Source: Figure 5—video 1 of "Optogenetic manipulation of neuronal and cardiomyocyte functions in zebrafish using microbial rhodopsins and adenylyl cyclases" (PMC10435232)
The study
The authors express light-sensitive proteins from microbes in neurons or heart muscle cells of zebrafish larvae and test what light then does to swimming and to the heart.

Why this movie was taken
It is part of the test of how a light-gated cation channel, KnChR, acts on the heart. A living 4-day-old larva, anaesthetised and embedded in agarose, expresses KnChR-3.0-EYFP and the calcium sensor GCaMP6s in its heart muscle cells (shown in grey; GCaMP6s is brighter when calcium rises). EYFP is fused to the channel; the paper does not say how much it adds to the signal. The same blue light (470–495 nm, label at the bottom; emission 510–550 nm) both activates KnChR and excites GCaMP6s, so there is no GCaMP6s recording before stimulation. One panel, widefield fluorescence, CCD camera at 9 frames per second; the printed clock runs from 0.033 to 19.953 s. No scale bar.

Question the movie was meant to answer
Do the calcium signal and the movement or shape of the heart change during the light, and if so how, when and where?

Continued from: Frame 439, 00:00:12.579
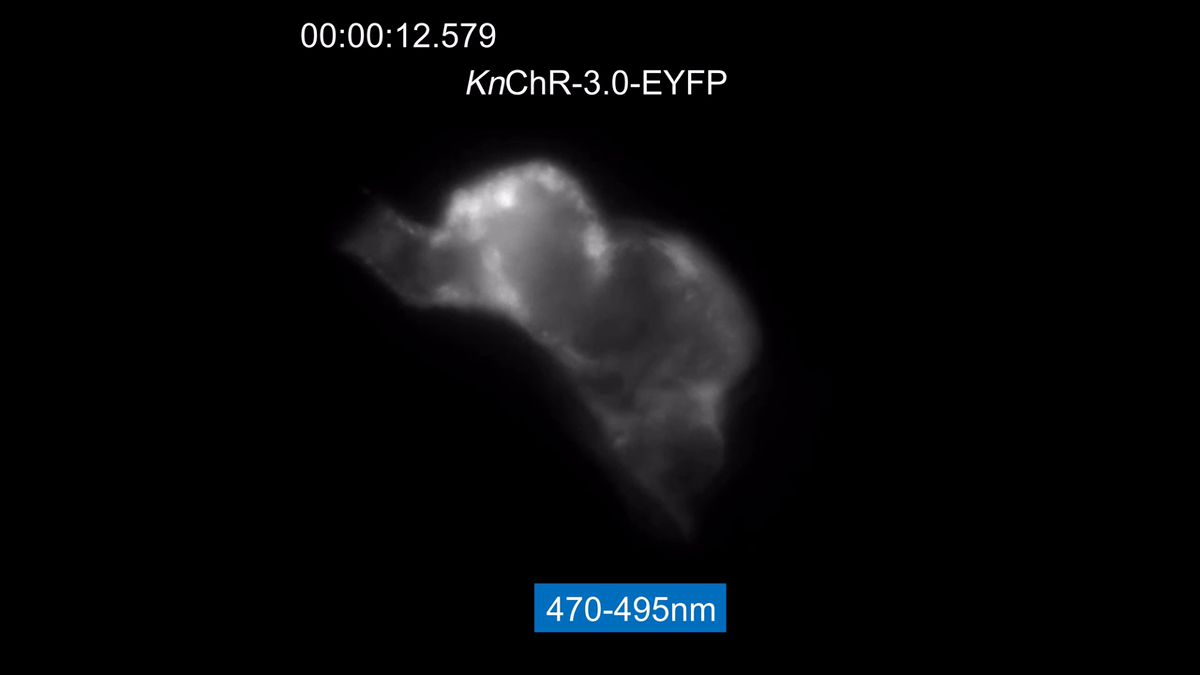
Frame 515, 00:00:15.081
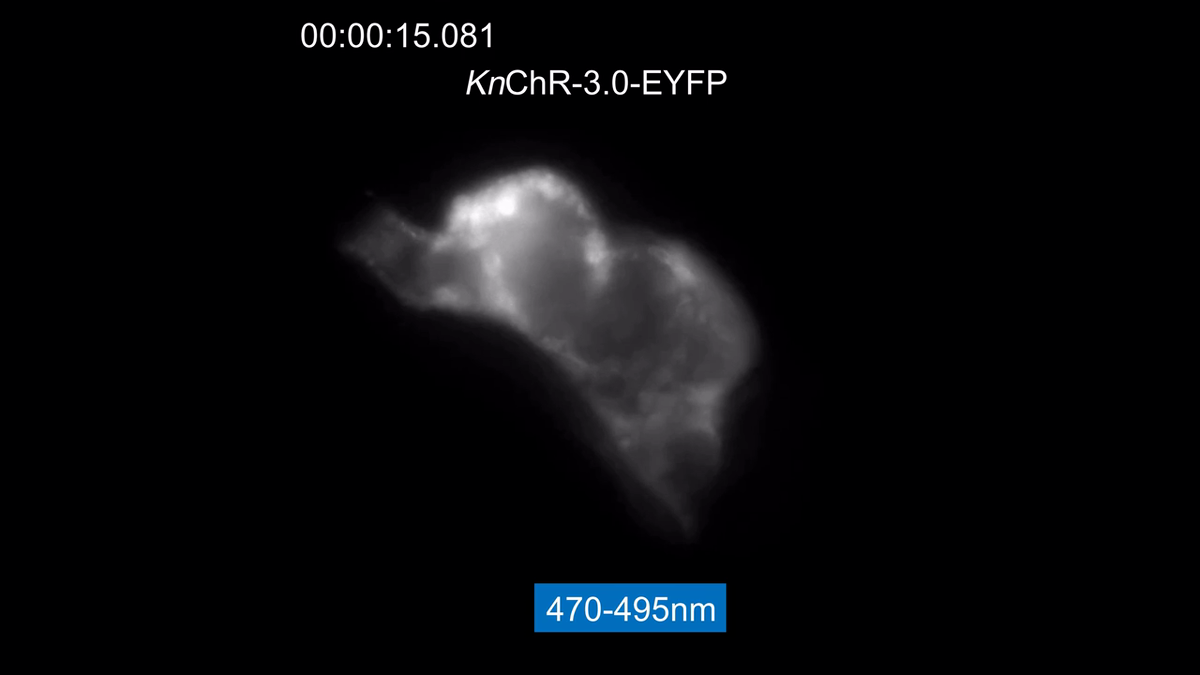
The heart is still not beating, and both chambers keep drawing down slowly, the ventricle now perhaps adding some shortening of its own. The outer ventricular wall and outer canal muscle creep toward the atrium without rebound, while the wall on the inner curve moves less and the outflow end barely moves. The ventricle therefore becomes shallower by only a few per cent, which tilting alone explains less well, though rotation in depth could look the same.

Signal rises most in the already bright muscle of the ventricle's outflow-side shoulder, where the brightest points begin to reach the recording's upper limit. In proportion to their own brightness, the inner-curve wall and atrial wall gain nearly as much, the outer canal muscle less, and the inner canal muscle nothing. This probably reflects slow calcium loading over much of the myocardium under continuing KnChR depolarisation, with the shoulder standing out where channel or sensor is most abundant or calcium removal weakest; local compaction, focus or haze from the bright shoulder could contribute. No flash spreads between chambers, so excitation has not visibly recovered.

The atrium's roof sinks and the folds near its notch become denser, but its outer bulge hardly retreats. Its tightening has become uneven and may be slowing, with passive emptying still possible.

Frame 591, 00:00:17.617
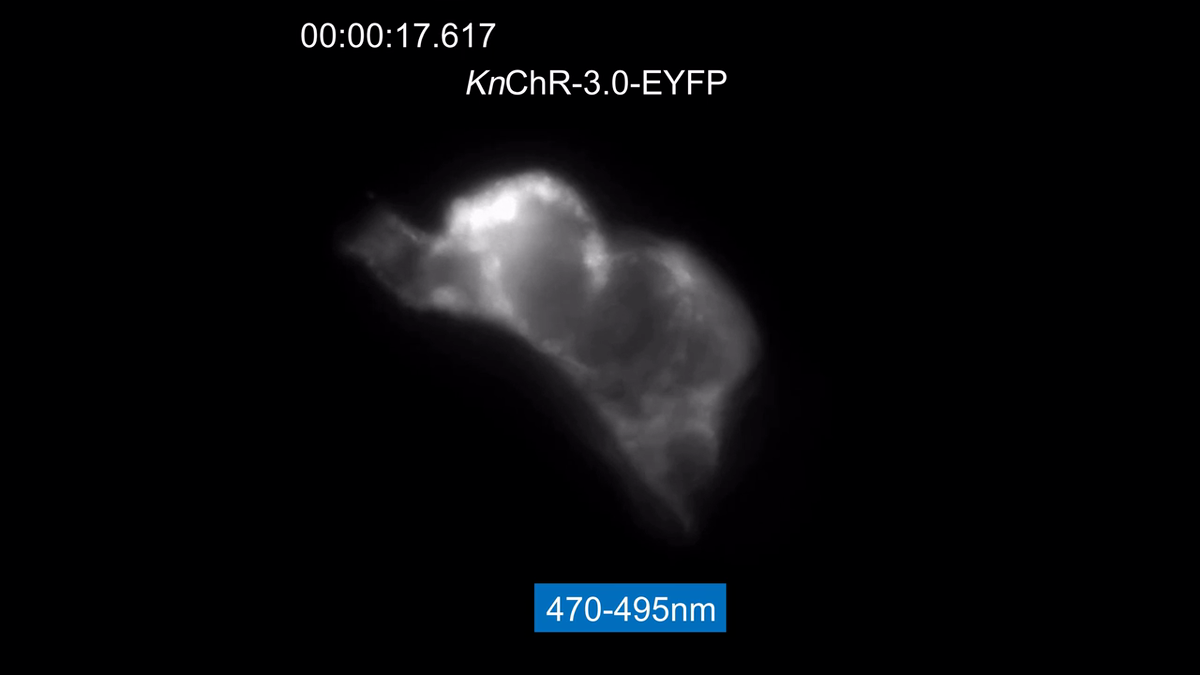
The arrested heart has nearly stopped changing shape, but signal keeps climbing in the ventricle. In the muscle of the outflow-side shoulder, separate bright patches grow steadily and merge; the dome, the inner-curve wall and the outflow end brighten more faintly, and the inner canal muscle does not. The ventricular dome sinks only slightly, so compaction explains this rise less well than before. Calcium loading under continuing KnChR depolarisation is the likelier cause, because bleaching would dim the muscle and a focus change should not favour so many walls, though haze from the shoulder may add to its neighbours. The brightest patches have reached the top of the recorded range, which would hide any further rise or small oscillations there.

The atrium's notch, folds and outer bulge hold almost still and its wall does not clearly brighten, so its tightening has probably reached a plateau, with calcium entry and removal or wall tension and blood pressure roughly balanced. The ventricular shortening I suggested earlier gains little support: its calcium may be rising without enough force to shrink the chamber. No beat or spreading flash returns.

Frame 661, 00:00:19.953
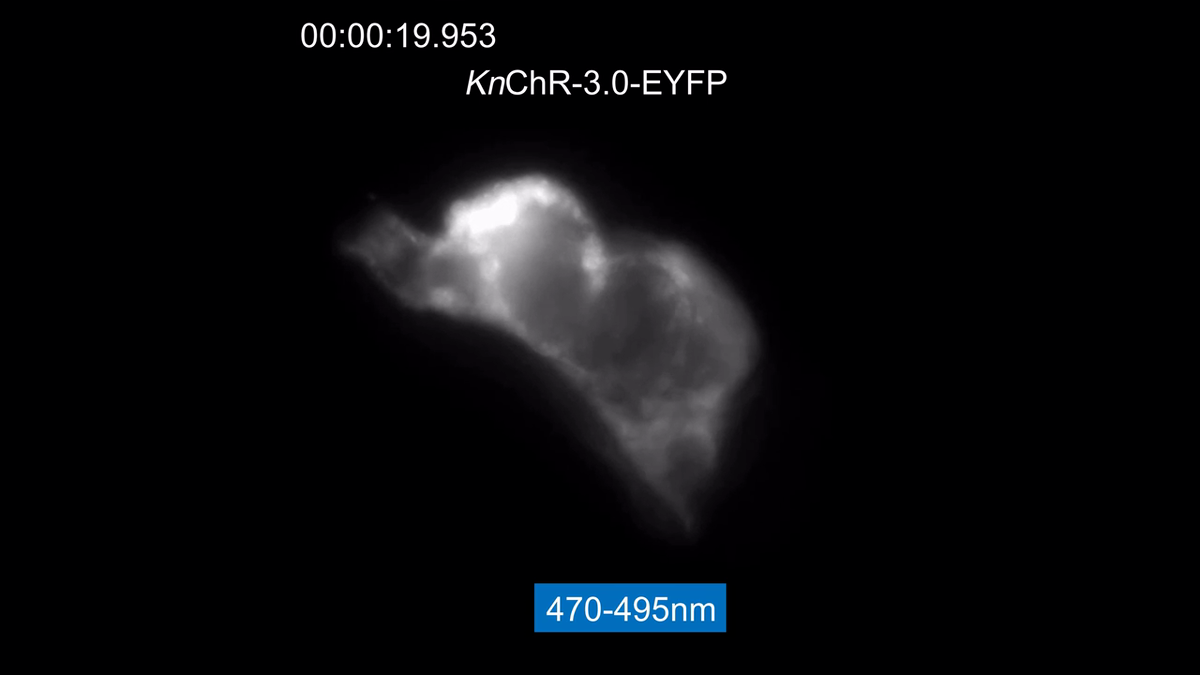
The heart ends the recording still arrested and almost motionless, while its signal continues to rise slowly. The ventricular dome and both sides of the canal sink very slightly together, and the distances between dome, canal and outflow-side shoulder hardly change. The ventricle is therefore tilting a little further rather than measurably shrinking, and weak ventricular shortening gains no new support. The fully bright area in the shoulder grows by more than half, so GCaMP6s cannot show how far calcium rises at its centre. The outflow end, which is not saturated, still brightens by about a tenth, and the inner-curve wall slightly, which suggests that calcium loading has not levelled off everywhere, although haze could contribute near the shoulder.

The atrium's notch and folds barely change, supporting a plateau. No beat or spreading flash returns, so KnChR probably still keeps excitation blocked while calcium entry maintains low atrial tone. Over 20 s, rapid arrest in a relaxed shape was followed by slow atrial tightening, tilting of the ventricle and widespread signal gain. Because the light never goes off, recovery and strict light dependence remain untested here.

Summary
In a beating heart, brief depolarisations open calcium channels, and each calcium rise drives a contraction. Here light opens KnChR continuously, probably holding cardiomyocytes depolarised, with sodium and calcium channels inactivated. The heart moves at 0.03–0.17 s, but by about 0.6 s both chambers settle in a relaxed, open shape, and no clear beat follows. The whole heart is jolted at 2.84 s, about 3.6 s and repeatedly from 4.4 to 5.0 s, most likely because something outside the myocardium moved it. The atrium's outer wall dents during the later jolts and does not recover. It then tightens smoothly, folds and brightens, ending nearly a fifth narrower; its width levels off by about 14 s and its roof by about 16 s. From about 8.5–9 s the ventricle is mostly pulled and tilted by the atrium, narrowing clearly only beside the outflow end. Signal in its outflow-side shoulder climbs from about 3 s until its centre saturates. Calcium entry outpacing removal would explain both atrial tone and brightening, but passive emptying, tissue compaction, haze and focus could contribute.

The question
Partly. Movement and shape clearly change during the light: beating is absent from about 0.6 s, with open chambers at 2.77 s. The atrium is notched from about 5.2 s and much smaller at 12.58 and 19.95 s, whereas the ventricle changes mainly in tilt. The signal changes regionally: canal muscle fades with a time constant of about 1 s, whereas the ventricular shoulder brightens from about 3 s and the atrial wall from about 4 s. The shoulder gains most in absolute signal, more than doubling, and the atrial wall at least as much in proportion, partly by folding; neither shows beat-like flashes. A calcium rise is likely but unproven, because EYFP, compaction and focus also affect brightness. Without a pre-light recording, light-off period or channel-free control, the movie cannot show that KnChR caused these changes. Companion recordings make it more plausible: a 100 ms flash interrupts a KnChR heart beating about three times a second for more than a second, and under the same continuous light a heart with the anion channel GtACR1 dims to about a tenth while its chambers stay open.

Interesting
1. The heart stops relaxed, and the atrium tightens only seconds later. Ventricular signal is already rising by then. Electrical block may come first, with calcium-driven tone building afterwards; the jolts may have started the atrial dent. I am fairly sure of the sequence, less of the cause. Voltage imaging alongside a red calcium sensor, with myosin inhibited or calcium entry blocked, could separate tone from passive emptying.

2. Signal in the ventricle's outflow-side shoulder more than doubles while the chamber barely shrinks. Calcium loading with little force is possible; so is uneven channel or sensor expression. I am fairly sure the rise is real, since bleaching works against it and it begins before the ventricle changes shape. Ratiometric imaging at lower exposure, with KnChR mapped separately, would test this.

3. Canal muscle is brightest at 0.03 s, then fades; its outer side brightens again slightly after about 9 s, its inner side does not. It may be finishing the last calcium transient, or clearing calcium better. I have low confidence in the reason, since motion blur, initial saturation and bleaching also affect it. Faster imaging with a pre-light baseline, using a sensor excited outside KnChR's range, would help.

